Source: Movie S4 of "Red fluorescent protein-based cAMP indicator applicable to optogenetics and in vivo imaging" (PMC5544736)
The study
The authors built Pink Flamindo, a single red fluorescent protein-based cAMP indicator, and tested it as purified protein, in cultured cells, with optogenetic tools and in mouse brain.

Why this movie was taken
It is the dual-colour test. Mouse MIN6 m9 pancreatic beta cells co-express Pink Flamindo (brighter when cAMP rises) and the green calcium indicator G-GECO (brighter when calcium rises). The same field is shown twice: left, magenta, should be Pink Flamindo; right, green, should be G-GECO (inferred from the colours; the panels are not labelled). Tolbutamide (200 µM), a drug that closes ATP-sensitive potassium channels, is applied during the recording; an on-screen label names it. Widefield fluorescence microscope, 40x objective with 1.5x intermediate lens, filter sets switched automatically. The printed clock runs from 00:00 to 20:00, read as min:s; 241 frames, so about 5 s apart. No scale bar is visible in the frames supplied.

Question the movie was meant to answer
Can cAMP and calcium be followed together in the same cells, and does either signal change over time when tolbutamide is applied, and how?

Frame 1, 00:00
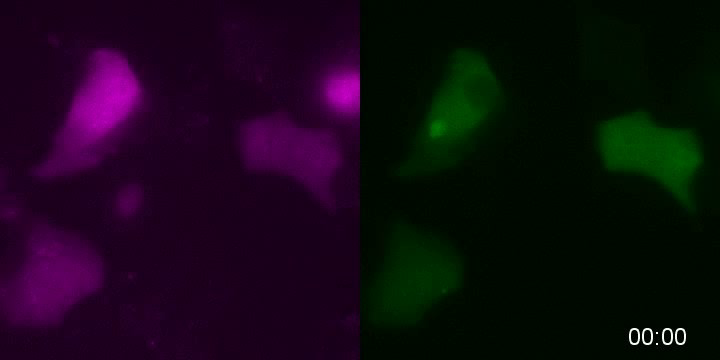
These MIN6 m9 cells are insulin-secreting beta cells, and they carry two soluble reporters, Pink Flamindo for cAMP and G-GECO for calcium. In beta cells generally, glucose metabolism raises ATP, which closes ATP-sensitive potassium channels. The membrane then depolarises, voltage-gated calcium channels open, and calcium entry triggers insulin release. cAMP, made by adenylyl cyclases and broken down by phosphodiesterases, amplifies that release. Calcium can act on both enzyme groups through calmodulin, so a calcium rise could push cAMP up or down. Tolbutamide binds the channel's SUR1 subunit and closes it without extra metabolism, so the experiment asks whether calcium entry started this way also moves cAMP.

The cells are at their starting level, with no drug label on screen. Three cells clearly carry both reporters, in different proportions: the elongated cell is strongest in Pink Flamindo, the polygonal one in G-GECO, and the large lower cell is modest in both. A rounded cell at the edge shows Pink Flamindo with almost no G-GECO. These differences probably reflect uneven expression, so each cell must be judged against its own baseline. In the elongated cell, G-GECO is dimmer over a rounded area, probably the nucleus; its bright spot could be aggregated reporter or autofluorescence, and one frame cannot establish a local calcium signal.

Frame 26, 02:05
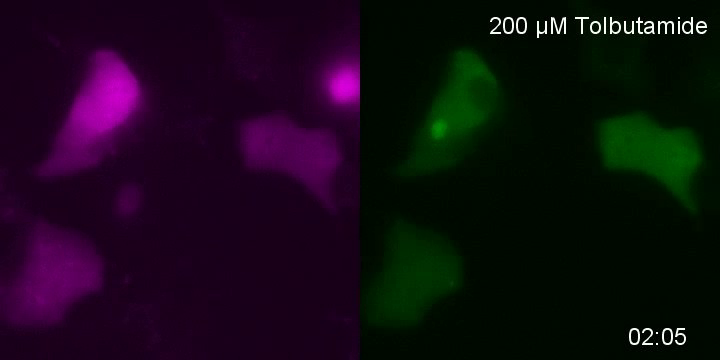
The beta cells stay at rest through the two-minute baseline, and tolbutamide has only just arrived, its label appearing at 02:00. G-GECO is flat to within a few percent in all three co-expressing cells, the polygonal one included, and Pink Flamindo drifts up by only a few percent. So there are no spontaneous calcium spikes or cAMP swings at this sampling, and later changes can be judged against a flat baseline. At 02:05 G-GECO is up by roughly a tenth in the large lower cell and less in the elongated one, which may be the first calcium entry as the drug mixes in, closes enough channels and lets the membrane depolarise.

The bright G-GECO spot in the elongated cell persists throughout, which argues against a brief calcium event. The rounded edge cell becomes slightly brighter in Pink Flamindo, but this began before the label and accompanies movement, so it is not good evidence of a cAMP rise.

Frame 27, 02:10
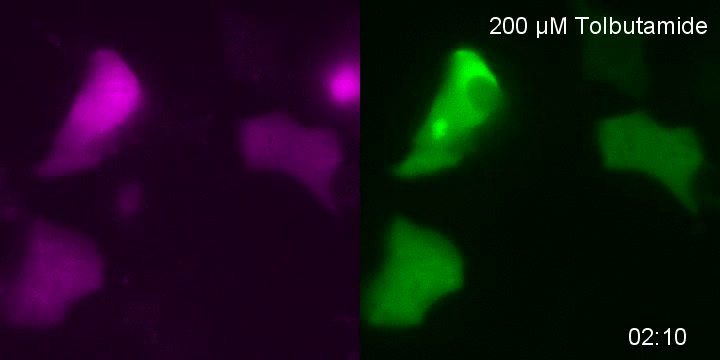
Tolbutamide now appears to have triggered calcium entry across the beta cells: within one 5 s interval G-GECO rises about threefold in the elongated and large lower cells, about 15% in the polygonal cell, and visibly in the faint cell near it. Such an abrupt onset fits KATP closure depolarising the membrane past the threshold for voltage-gated calcium channels. The whole cytosol is already bright, so calcium spread faster than this sampling can resolve. The polygonal cell starts more gently, perhaps because fewer channels have opened.

Pink Flamindo also brightens in the same interval, by about 7-11% in each co-expressing cell and in the rounded edge cell. That suggests cAMP begins to rise together with calcium. In MIN6 cells, calcium entering through L-type channels activates adenylyl cyclase 8 (PMC3781085), which would do this. The rounded cell has almost no G-GECO, so bleed-through does not explain its rise, and a small fluorescent patch outside the main cells stays constant, which argues against a lamp change. A direct effect of the drug on the reporter, or a pH change, cannot be excluded yet.

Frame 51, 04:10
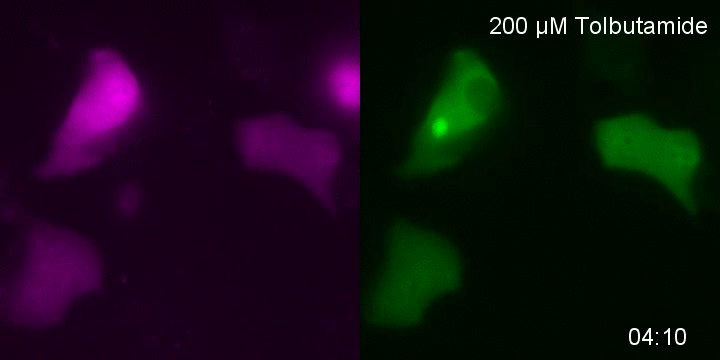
The beta cells complete a large calcium transient with a cAMP transient alongside it, while tolbutamide is still present. G-GECO peaks at about 02:25-02:45, near four times rest in the elongated and large lower cells and twice rest in the polygonal cell, then loses most of the rise by 04:10, staying above rest in all three. Calcium channels probably inactivate or the membrane partly repolarises, while pumps and exchangers clear the cytosol.

Pink Flamindo peaks at 02:15-02:20 in the elongated cell (about 23% up) and lower cell (15%), and near 02:35 in the polygonal cell (26%), whose calcium also peaks late. It then falls back quickly in the lower cell, reaching slightly below its start by 04:00, and to about 7% above in the polygonal cell, but stays 17-18% up in the elongated cell. Calcium-activated adenylyl cyclase followed by phosphodiesterase breakdown would give this shape. The different time courses argue against a focus or lamp artefact. The rounded edge cell also rises by nearly a fifth.

The elongated cell's bright spot brightens well beyond its resting level and outlasts the cytosolic decline, so it is not plain autofluorescence; it may be reporter in a compartment that releases calcium slowly.

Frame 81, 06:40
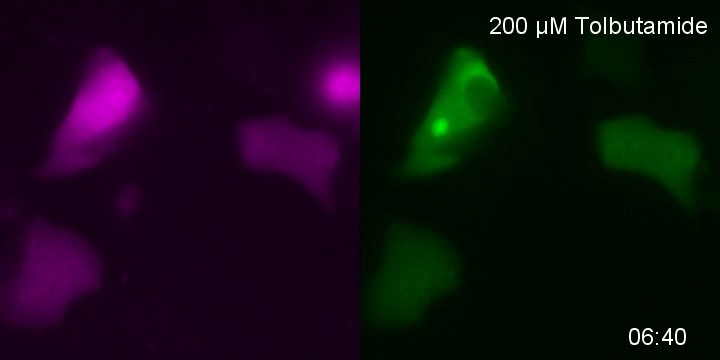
The beta cells' response in tolbutamide becomes repetitive: the large lower cell now fires separate calcium spikes, most lasting one or two frames. Its G-GECO is raised at 04:35 and 04:50, low at 05:00, spikes near threefold at 05:30, is partly raised at 05:40, falls to about a third below its pre-drug level near 06:00, and spikes again at 06:30. Brief channel opening, then repolarisation and pumping, would produce this. The elongated cell peaks at 04:55 and otherwise flickers around twice its resting level without returning to rest, so its entry is frequent enough to hold average calcium up.

The polygonal cell loses G-GECO gradually, then faster after about 06:15, reaching its pre-drug level while the others fire, which argues against a lamp fluctuation.

Pink Flamindo declines slowly in the elongated cell (still about 13% up) and the polygonal cell (about 4% up). In the lower cell it stays some 8% below its start until 05:30, then returns to its start by 06:20, as calcium is at its lowest. Calcium-activated phosphodiesterase relaxing would fit, since cytosolic cAMP falls as calcium rises in other MIN6 work (PMC7671691), but one episode is weak evidence. The rounded edge cell shifts inward, so its brightness remains uninterpretable.

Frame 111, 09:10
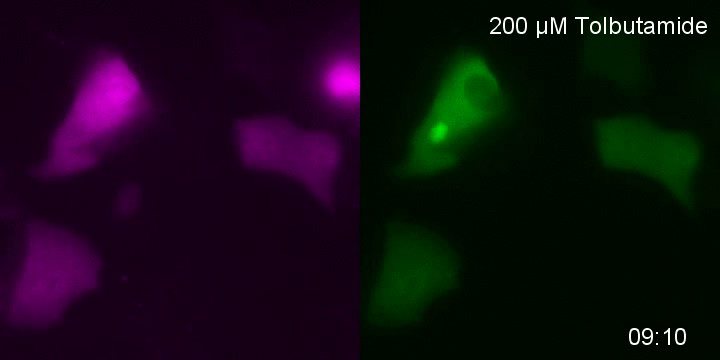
The large lower beta cell fires a train of brief calcium spikes in tolbutamide, at 07:05, 07:25, 07:40, 08:00, 08:15, 08:40 and 09:00. Most occupy a single 5 s frame, with G-GECO returning near rest between them, so each probably reflects a short burst of channel opening followed by fast pumping and repolarisation. The elongated cell flickers on a raised level instead, with its clearest peaks at 07:35, 07:50 and 08:55, mostly not matching the lower cell. This favours largely independent excitability.

The polygonal cell shows no spikes. Its G-GECO falls until about 07:10, levels off more than a quarter below its pre-drug value and lifts slightly after 08:30. Calcium settling low, rather than bleaching alone, would explain the levelling.

Pink Flamindo does not jump with individual spikes, but it drifts up by about a tenth between 07:00 and 09:00 in the lower and polygonal cells, and barely changes in the elongated one. In the polygonal cell the drift accompanies low calcium, as expected if calcium-dependent breakdown of cAMP has eased. The drift is slow and the cells reshape slightly, so this is suggestive only.

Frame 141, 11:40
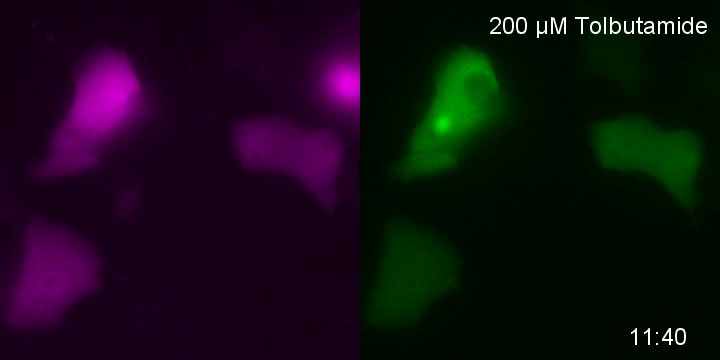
The two spiking beta cells now follow different patterns under the same tolbutamide. The large lower cell fires its strongest spike so far at 09:20, more than five times rest and gone within 5 s, then only weaker ones (09:55, 10:10, 10:45, 10:55) before falling quiet from about 11:05. The elongated cell flickers on a raised level, lowest near 10:05, then climbs to repeated sharp peaks at 10:50, 11:05, 11:20 and 11:35. KATP channels are presumably closed in both, so each cell's calcium channels, remaining potassium currents and clearance probably set its own rhythm. What looks like a plateau in the elongated cell is a run of closely spaced spikes on incomplete recovery.

The polygonal cell's G-GECO climbs slowly, by about a fifth from 09:10 to 10:30, and stays there, so its earlier dimming was not simply bleaching.

Pink Flamindo dips a few percent in all cells around 09:45 as their edges blur, which is a focus shift. Apart from that, it edges up in the lower cell as its spiking thins out, and shows no reliable trend in the elongated or polygonal cell. The rounded edge cell fluctuates as it shifts.

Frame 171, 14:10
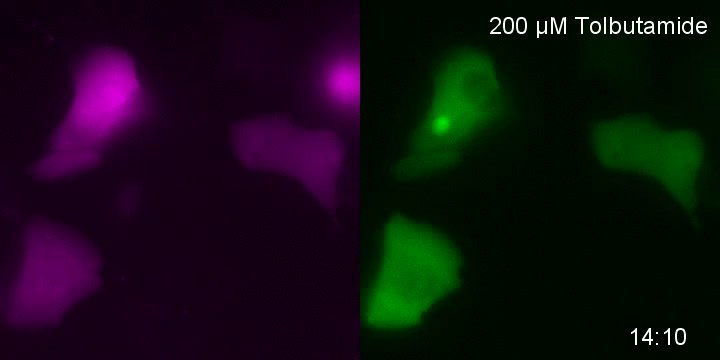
The large lower beta cell resumes firing after about 80 s of quiet, so its silence was a pause between calcium bouts, not exhaustion. G-GECO stays near rest until 12:20, then spikes three- to fourfold at 12:25, 12:40, 13:05 and 13:20 and again, less regularly, to 14:10. At 13:45 a rounded central region, probably the nucleus, is brighter than the surrounding cytosol, but at 13:55 and 14:10 it is the dimmer part. This reversal suggests that calcium enters and leaves across the plasma membrane while the nucleus lags behind, so 14:10 catches a bout just after onset. Cell thickness alone would not reverse the pattern.

The elongated cell keeps flickering on its raised level, with peaks at 12:15, 13:10, 13:55 and 14:05, so its dim look at 14:10 is one trough. The polygonal cell stays fairly level, slightly higher around 13:00.

Pink Flamindo falls by about a tenth in the lower cell between its quiet spell and 13:45, as spiking resumes. It also falls by about a tenth in the polygonal cell after 12:40, and is steady in the elongated one. In the lower cell, low calcium goes with higher cAMP and renewed calcium with lower cAMP, which fits calcium-activated phosphodiesterase.

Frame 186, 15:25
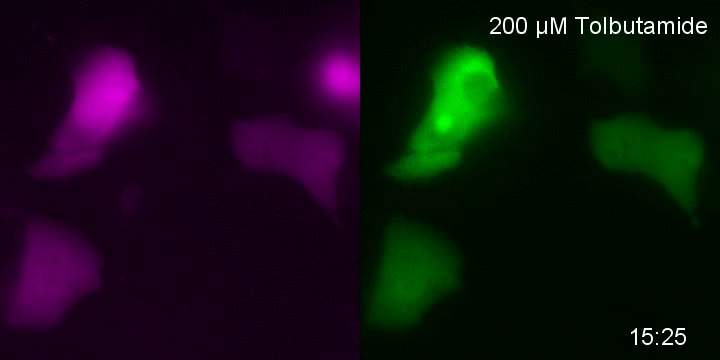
The two spiking beta cells are cycling calcium within seconds. The large lower cell's G-GECO is high at 14:10 and 14:20 but low between them, and high again at 14:45 and 14:55, each for a single frame, with a weaker bout at 15:10 and a slow lift by 15:25. The elongated cell peaks at 14:50, is raised again at 15:00, eases at 15:05-15:10 and then surges to a higher level by 15:25. Brief depolarisations, each followed by rapid calcium removal, would explain this. The lower cell returns near rest between spikes, whereas the elongated cell does not, so its average calcium stays high.

In the elongated cell, the thin tail swings more sharply than the thick body: between 15:00 and 15:10 the tail loses about half its brightness but the body only about a tenth. Its greater membrane area per volume probably lets calcium enter and leave faster, supporting exchange across the plasma membrane.

The polygonal cell stays level. Pink Flamindo does not visibly follow individual spikes in any co-expressing cell. These swings are probably too brief to move whole-cell cAMP, which would track calcium averaged over tens of seconds.

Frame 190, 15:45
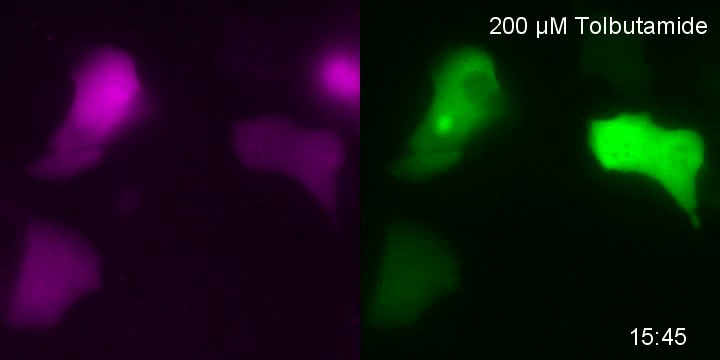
The polygonal beta cell fires its first spike-like calcium surge about 13.5 minutes after tolbutamide appeared: its G-GECO lifts slightly at 15:40, then jumps about threefold throughout the cell by 15:45. This rules out near-saturation of its reporter as the reason for its smaller first response, and shows that calcium entry can be strong. With KATP channels probably blocked long before, residual potassium currents may have held it below threshold until a small further depolarisation opened calcium channels together; release from internal stores could contribute.

The other two cells spike over roughly 10-15 s. The lower cell flares at 15:30, is dim at 15:35, partly recovers at 15:40 and is dim again at 15:45; the elongated cell dips at 15:30, recovers to a peak at 15:40, then falls. They are opposed at first but rise and fall together at the end, so phase relations shift, and 5 s sampling barely resolves them.

Pink Flamindo does not rise in any of the three. In the polygonal cell it is, if anything, slightly lower, although G-GECO is far brighter than at 02:35, when Pink Flamindo had risen by a quarter. G-GECO bleed-through therefore cannot explain that early rise, which strengthens its reading as cAMP.

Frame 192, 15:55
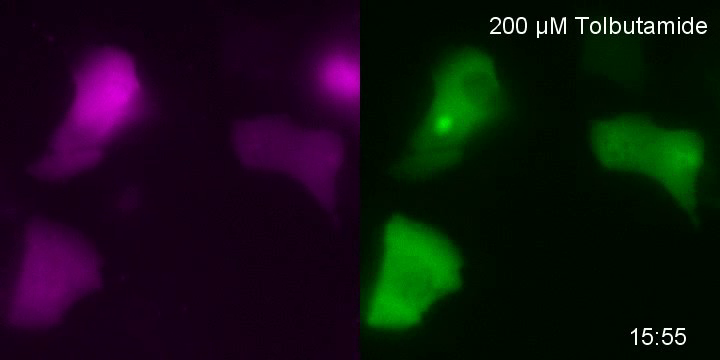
The polygonal beta cell's first large calcium spike ends within about 15 s: its G-GECO stays high at 15:50, then loses most of its brightness by 15:55. Calcium channels probably closed as the membrane repolarised, while pumps and exchangers cleared the cytosol. A rounded area toward its tailed end, probably the nucleus, is slightly dimmer than its surroundings at 15:45, fills in by 15:50 and remains brighter at 15:55. The nucleus therefore seems to fill and empty after the cytosol, as inferred earlier in the lower cell. This fits entry and removal across the plasma membrane, though it does not exclude store release.

The large lower cell is quiet at 15:50, then spikes by 15:55 with its central region still dim, consistent with a bout just after onset. The elongated cell meanwhile declines, so the three cells are again out of step.

Pink Flamindo dips by about 4% in the polygonal cell by 15:55 and shows no clear change in the other two. A fall rather than a rise after a strong calcium spike would fit calcium-activated phosphodiesterase outweighing cyclase at this point, but the step is small and also follows a slow decline.

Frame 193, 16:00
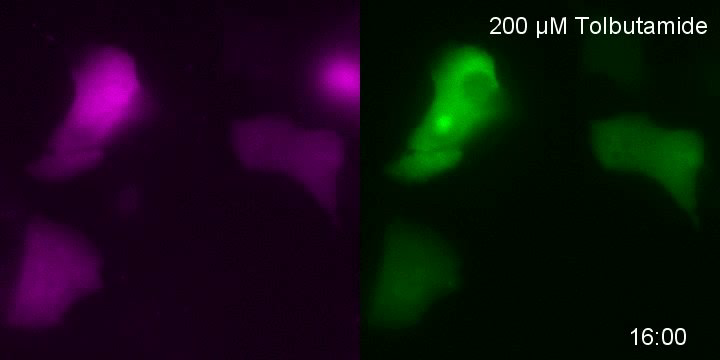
The large lower beta cell completes a very brief calcium spike, while the elongated cell starts a new one. The lower cell's G-GECO was low at 15:50, high at 15:55 and is low again by 16:00, so calcium entered and was largely cleared within about 10 s. Brief calcium channel opening, ended by repolarisation and followed by fast pumping, would fit. The dim central region has gone, leaving the centre no darker than its surroundings, as expected if the nucleus empties after the cytosol.

The elongated cell brightens from body to tail, with the tail more than doubling while the body gains about a third, as expected if calcium comes in across the membrane of the thin part. The polygonal cell loses more G-GECO and is back near its pre-spike level. The first two cells have again swapped phase, which favours separate rhythms.

Pink Flamindo stays at its slightly lowered level in the polygonal cell about 15 s after its jump, and shows no visible spike-linked change in the other two, so the calcium spike has not been followed by a cAMP rise so far.

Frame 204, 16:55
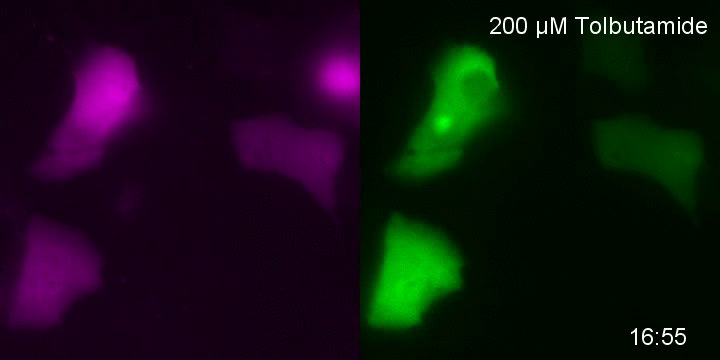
The large lower beta cell ends a pause of roughly 30 s with its strongest calcium bout yet. G-GECO spikes at 16:15, is low from 16:20 to 16:45, lifts at 16:50 with its centre hardly standing out, and reaches more than five times rest by 16:55, when the centre is brightest. The nucleus has therefore probably filled a few seconds after the cytosol. Tolbutamide was present throughout the pause, so slow recovery of calcium channels or fading of residual potassium currents probably set the restart time.

The elongated cell cycles about every 20 s: low at 16:10, high at 16:15 together with the lower cell, low at 16:25, high at 16:35, low at 16:45 and rising at 16:55. Its tail again swings most.

The polygonal cell's G-GECO declines to well below its pre-spike level without a second spike.

Pink Flamindo climbs about 9% in the polygonal cell as its calcium falls. In the lower cell it climbs during the pause to nearly 30% above its start at 16:50 and dips as the bout begins. cAMP thus seems to recover when calcium is low, which fits calcium-activated phosphodiesterase acting over tens of seconds; in other MIN6 work cytosolic cAMP runs opposite to calcium (PMC7671691).

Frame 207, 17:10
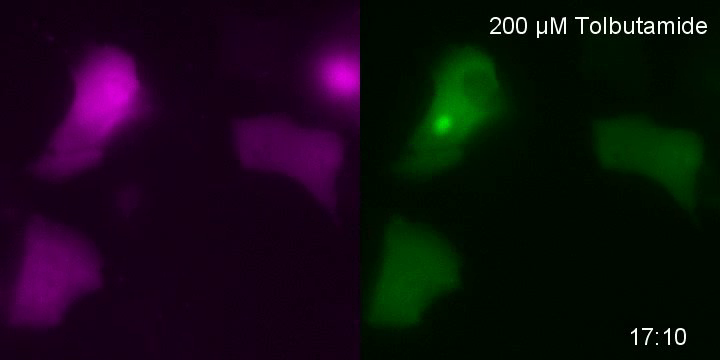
The two spiking beta cells briefly cycle calcium in step. In both the large lower cell and the elongated cell, G-GECO drops by 17:00, partly recovers at 17:05 and is low again by 17:10. This looks like two depolarisations about 10 s apart, with fast clearance after each. The faint cell near the polygonal one follows the same sequence weakly, while the polygonal cell stays level, which argues against lamp flicker. Over the preceding minutes the two cells' fast spikes were no more aligned than chance, so this short match is weak evidence for electrical coupling.

At 17:00 the lower cell's periphery has dimmed more than its central region, and the elongated cell's tail again falls furthest. Both fit calcium leaving across the plasma membrane, with the thicker, probably nuclear region lagging.

Pink Flamindo falls by nearly a tenth in the lower cell between 16:50 and 17:00, right through its strong calcium bout, then holds. Activation of a calcium-dependent phosphodiesterase by the large spike would explain the drop; acidification during calcium entry could also dim the reporter. The elongated cell shows no change, and the polygonal cell continues its slow rise.

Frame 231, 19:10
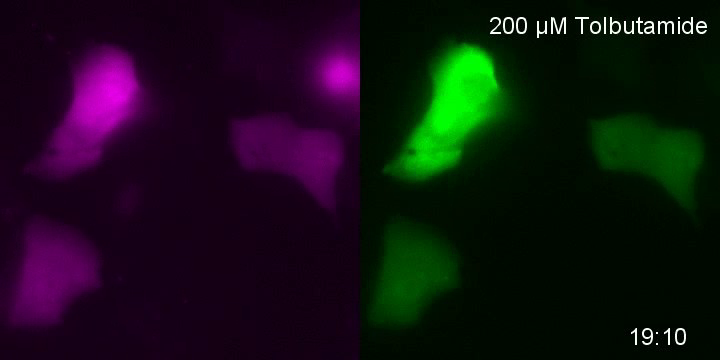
The elongated beta cell stops firing for over a minute and its cAMP appears to rise meanwhile. Its G-GECO decays after 17:15 to near its pre-drug level and stays flat from about 17:45 to 18:55, with no spike at 5 s sampling. The faint cell near the polygonal one is silent over the same period. The large lower cell is not: it spikes at 18:00, 18:50 and 19:05. Potassium currents other than KATP probably repolarised the elongated cell. It lifts at 19:00, and at 19:10 it fires throughout body and tail, its strongest calcium rise since the first transient, perhaps because its calcium channels had recovered from inactivation.

Pink Flamindo climbs steadily and evenly across the elongated cell, by about 14% from 17:10 to 19:05, while calcium is at rest, and rises more modestly in the polygonal cell, whose calcium is also low. Release of a calcium-activated phosphodiesterase would let cAMP build up, and higher cAMP could in turn favour renewed calcium channel activity; recovery from calcium-linked acidification could brighten the reporter too.

The elongated cell's bright spot fades slowly during the silence while its cytosol is flat, so the spot seems to lose calcium on its own slower schedule.

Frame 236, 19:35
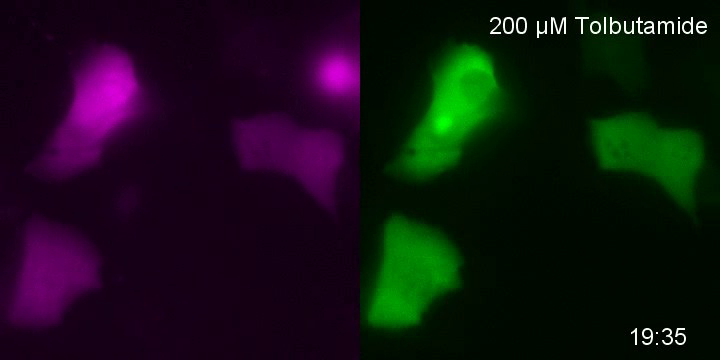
Three beta cells now raise calcium, each at its own time and rate. The large lower cell clears the rest of its last bout, with G-GECO reaching its lowest level around 19:25-19:30, then jumps severalfold at its edges by 19:35, so the centre stands out less, as expected just after channels open at the plasma membrane.

The elongated cell loses about a quarter of its spike by 19:20, more in the tail, rebounds at 19:25 and then holds near three times rest. Incomplete repolarisation or small unresolved spikes could sustain this.

The polygonal cell leaves its long steady level: G-GECO creeps up from about 19:10 and steps higher at 19:35. This is gentler than its 15:45 spike and may be a depolarisation near threshold. The faint neighbouring cell climbs over the same half minute, while the elongated cell's peak is fading, so its rise is its own and weak coupling within this group is possible.

Pink Flamindo in the elongated cell now falls, from about 23% above its start at 19:10 to about 13% at 19:35, as calcium stays high. With the climb during the preceding silence, this is the clearest sign that slow cAMP changes run opposite to calcium in this cell.

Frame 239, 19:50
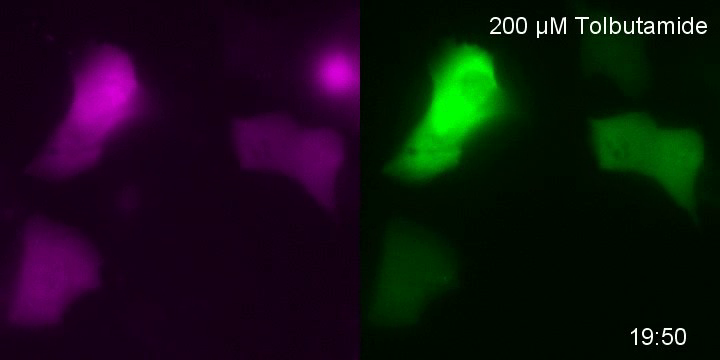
The large lower beta cell ends its calcium bout almost at once: G-GECO was high at 19:35, loses most of its brightness by 19:40 and keeps sinking slowly to 19:50. The thin edges fade hardest and leave the middle relatively bright, as expected if channels close and calcium is pumped out across the plasma membrane, though cell thickness contributes.

The elongated cell dips slightly at 19:40, then spikes by 19:50 from body to tail, bright enough to saturate the display in the body. Its intermediate calcium level may have reflected partial depolarisation, from which a full spike could readily start. It fires while the lower cell is quiet, so the two are again out of step.

The polygonal cell's gentle rise eases at 19:40 and partly returns without becoming a spike, suggesting that it approached threshold and fell back.

Pink Flamindo continues down in the elongated cell, to about 8% above its start, while its calcium stays high. In the lower cell, now quiet, it begins to rise again from about 19:45. The two cells' cAMP signals thus move in opposite directions, each opposite to its own calcium, which argues against a shared lamp or focus change.

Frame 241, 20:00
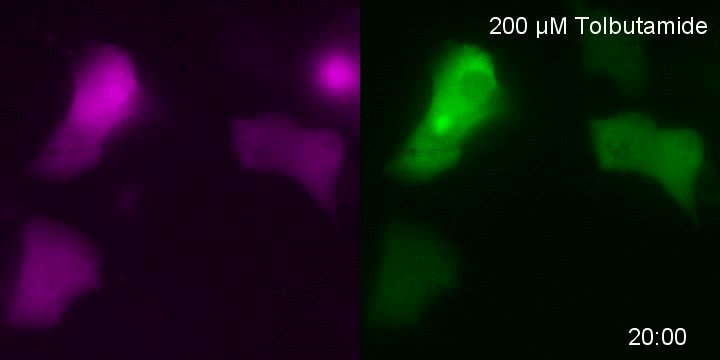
The elongated beta cell ends its last spike within 5 s and still holds raised calcium, about three times rest, when the recording stops. Its G-GECO falls steeply by 19:55, most in the thin tail; by 20:00 the tail has recovered a little while the body has not, so a new rise may just be starting where membrane is plentiful. The bright spot stands out again once the cytosol dims. The large lower cell stays quiet and the polygonal cell stays near its raised level.

Pink Flamindo reaches about 6% above its start in the elongated cell, ending its fall from 25% at 19:05, and continues to rise in the quiet lower cell. Over about 18 minutes tolbutamide has therefore driven an initial joint rise of calcium and Pink Flamindo, then repeated, mostly unsynchronised calcium bouts during which cAMP appears to drift slowly, often opposite to calcium. The two reporters can be followed together. Without a cAMP-insensitive control reporter in this movie, a pH contribution to the slow changes remains possible.

